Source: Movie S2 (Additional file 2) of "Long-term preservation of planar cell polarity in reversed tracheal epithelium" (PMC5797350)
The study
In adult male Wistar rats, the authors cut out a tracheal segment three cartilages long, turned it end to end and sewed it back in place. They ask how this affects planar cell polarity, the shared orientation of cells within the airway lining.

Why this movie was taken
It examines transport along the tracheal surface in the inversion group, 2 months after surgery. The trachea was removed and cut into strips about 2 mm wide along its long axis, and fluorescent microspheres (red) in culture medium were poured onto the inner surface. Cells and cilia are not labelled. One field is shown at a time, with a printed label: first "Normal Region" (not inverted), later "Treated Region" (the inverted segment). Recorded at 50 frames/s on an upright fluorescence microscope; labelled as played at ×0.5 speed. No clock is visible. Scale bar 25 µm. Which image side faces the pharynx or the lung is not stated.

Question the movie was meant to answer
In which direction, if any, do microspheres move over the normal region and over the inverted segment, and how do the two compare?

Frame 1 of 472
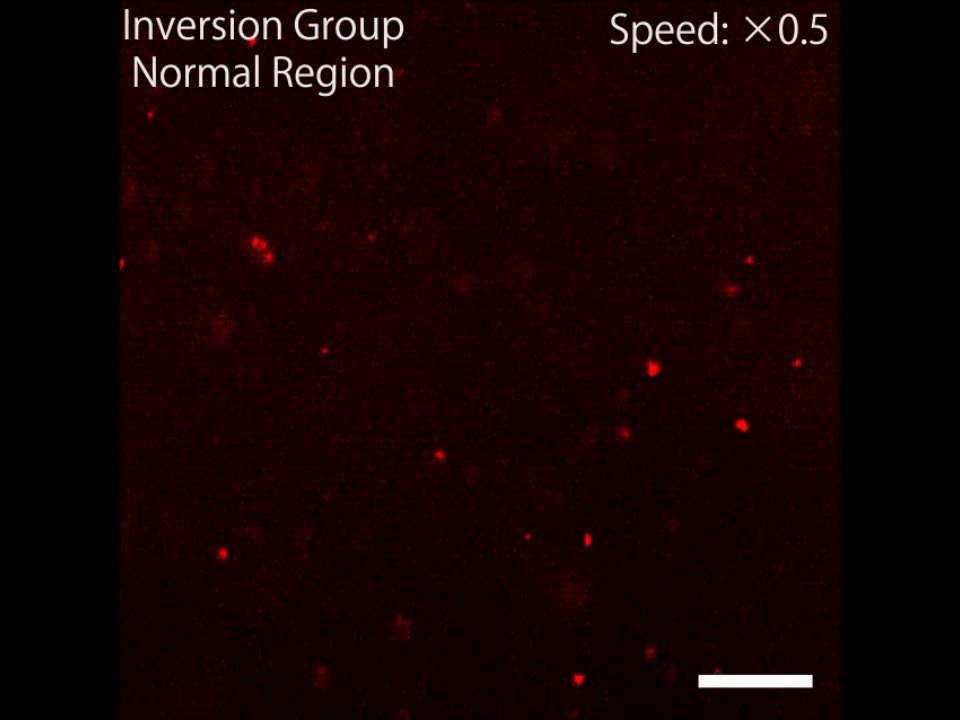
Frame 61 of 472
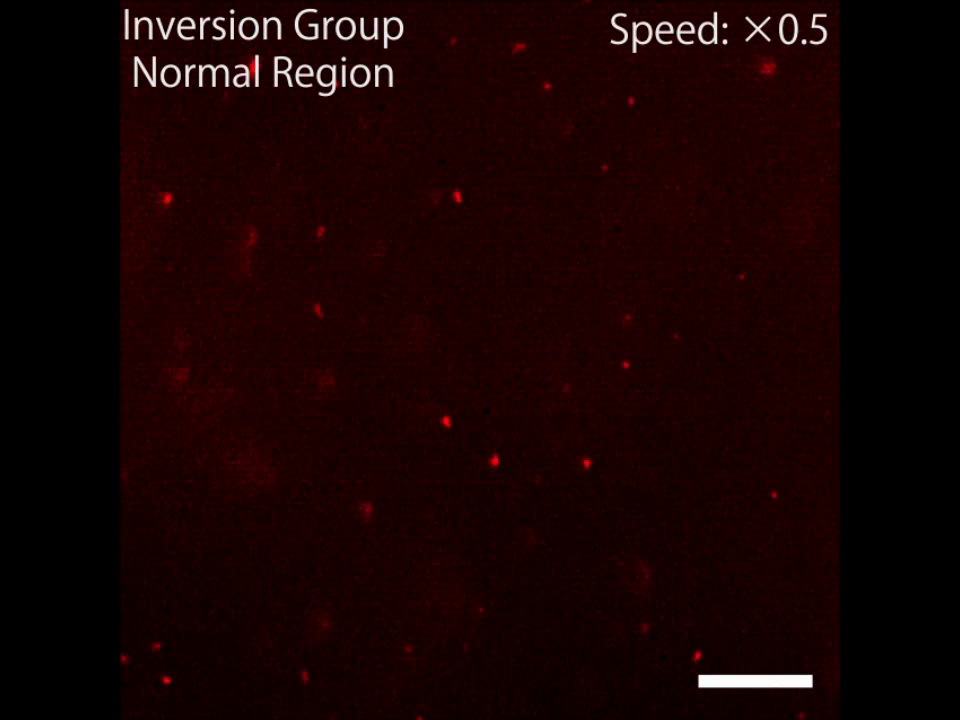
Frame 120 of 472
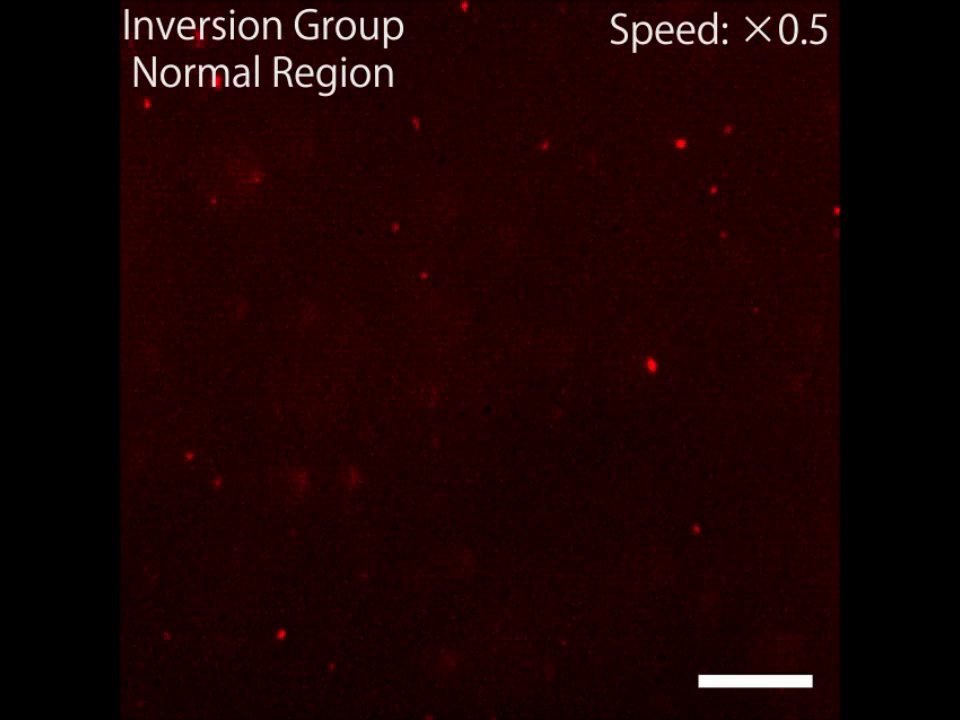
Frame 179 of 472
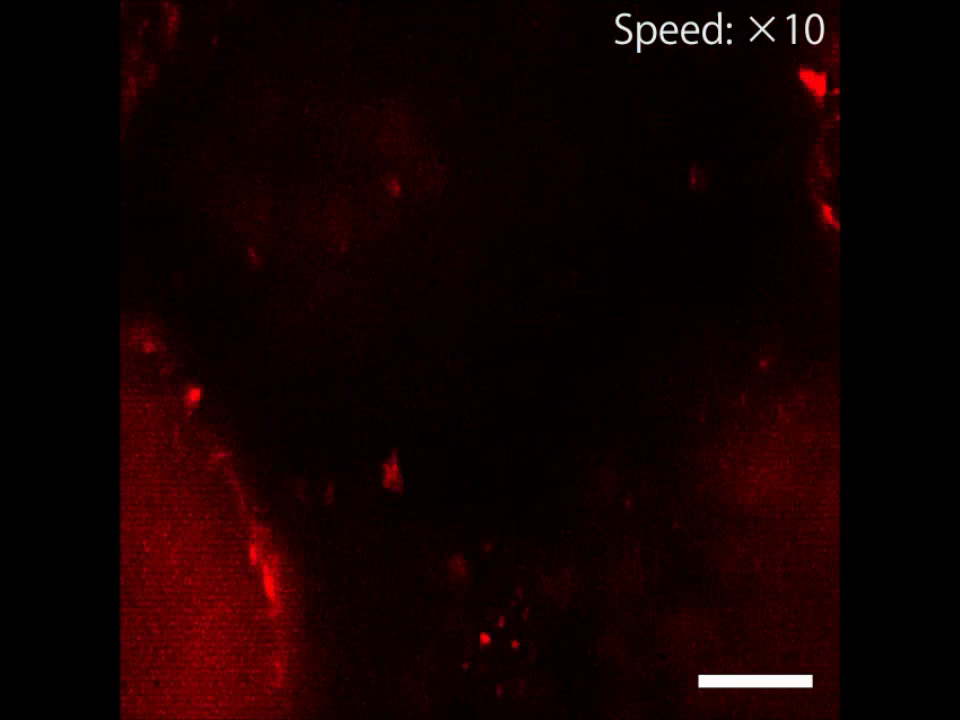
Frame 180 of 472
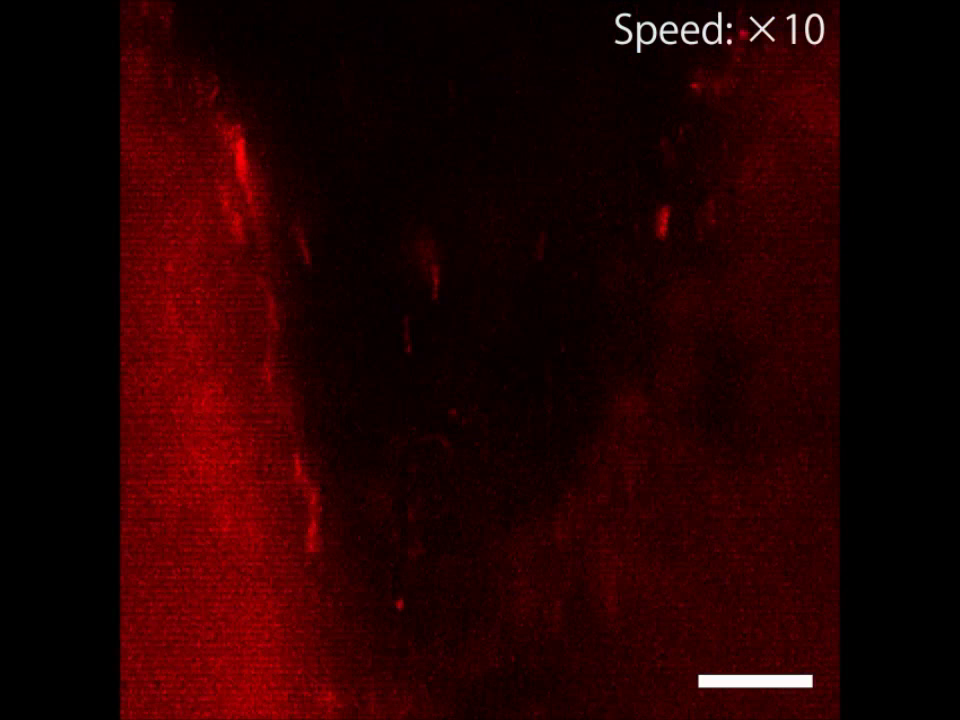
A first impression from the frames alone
Coordinated flow over the graft runs opposite to flow over the host lining. Seen: nearly all matched microspheres move up the field over the normal region at about 60 µm/s, and down it over still tissue glow in the inverted segment at about 95 µm/s. The view reaches the graft along a nearly straight path, so a turned image is unlikely. Inference: the graft's ciliated cells kept their original polarity for 2 months and still beat in coordination, so neighbouring epithelium did not reset them. This is the movie's main question, so it is important but not unexpected. Cilia are not visible.

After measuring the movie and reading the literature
Turned windpipe segment still sweeps its old way
Two months after a piece of rat windpipe was cut out, turned end to end and sewn back, beads over it move opposite to beads over the neighbouring untouched lining, which is exactly the result the paper reports.

The airway lining normally carries particles toward the throat because its ciliated cells share one orientation. The question is whether a segment turned end to end takes on its neighbours' orientation or keeps its own. The decisive test of mechanism, stopping the cilia, is not in this movie, and the pharyngeal side is not marked.

The observation holds in the one movie available. Over the normal lining 126 of 127 bead tracks run up the image at a median 56 µm/s; over the inverted segment 64 of 70 run down at 95 µm/s and 6 are still. Looser settings add noise: 223 of 283 treated tracks go down, 5 up, 12 elsewhere, 43 are still. Because a tracker can favour smooth paths, all detection pairs were also compared without tracking, and the same opposite directions appear. Shuffled frames left 1-4 tracks. The background under the graft beads is still. The normal field has no landmark, but its beads differ widely in speed at one moment, unlike stage drift. The frame ranges should be narrowed, because the file is labelled x10 from about frame 134.

In the control movie, where a segment was replaced without turning, 45 of 49 normal and 11 of 13 replaced-region tracks go up and none go down. Surgery alone did not reverse flow there.

Was the strip turned between fields? Across 183 transit steps a half-turned frame never fitted better, though three were close and a few others are dim or ambiguous. The path is nearly straight.

The best explanation is retained polarity of the graft, inferred from bead flow. The paper supplies what the movie lacks: 97.3% of ciliated cells beating toward the lung, matching basal feet, persistence to 6 months. Vangl1 staining gives only an axis. The paper's bead directions are looser than mine, 65.5% toward the lung and 8.6% toward the pharynx. One wording needs care: at 5 days cilia were diminished and the lining partly squamous, so the tissue's polarity persisted; survival of the same cells is not shown. The authors discuss this.

None of this is new. It is the paper's title, abstract and Fig. 3, and the authors cite older dog and rabbit work. Searches found no closer paper. Higher speed over the graft, from one field per region, supports no claim. The finding is real, correctly read, and already published by the authors.

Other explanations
1. Sample or image turned between fields (about 2%). Test: in 183 transit steps a half-turned frame never matched its predecessor better than the unturned one; 3 steps (307, 337, 339) were within 0.05 and so weak. Registration was also unreliable at 261 and 284, and frames 278-283 are dim. A slow turn or a cut between look-alike views is not fully excluded. Against it also: the strip was glued down and the n=3 mean is 177.2°.
2. Passive or recirculating medium flow (about 2%). The deciding test, stopping the cilia, cannot be run here. For: one field each, unknown bead depth. Against: steady, uniform graft flow, no reversal over the unturned graft (0 of 13 tracks down), beat directions in the paper.
3. Stage drift or tracking artefact (below 1%). Against: still background under the graft beads, mixed speeds in the normal field, shuffle and reversal tests, tracker-free peaks. Background drift could not be measured in the normal field.
4. Real speed gain in the graft: not testable. Speed also varies across the normal field (65 to 46 µm/s, left to right third), and bead height is unknown.

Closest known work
PMC5797350 (opened, the only paper opened): the source paper, same movie and same conclusion, with more evidence. Left as new: nothing but bead speeds, which it does not give. It cites earlier dog and rabbit studies (its refs 28, 29; not found in the searches, not opened) in which mucus in inverted segments ran from pharynx to lung.
PMC8008965 and PMC9513604 (not opened, abstract openings only): nNOS and Prickle1/2 in airway polarity; no graft inversion in the text shown.

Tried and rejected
Phase correlation for drift in the normal field failed for lack of landmarks; the spread of simultaneous bead speeds was used instead. In the treated field that spread is inflated by still tracks, so background shift was used. Frames 329-342 gave no tracks. Brightness as a depth proxy showed no relation to speed. Beat direction in MOESM4 was not measured; only every second frame is kept. In the control treated field the tracker-free peak sits at zero displacement (still objects); with zero excluded it is 82 µm/s up.

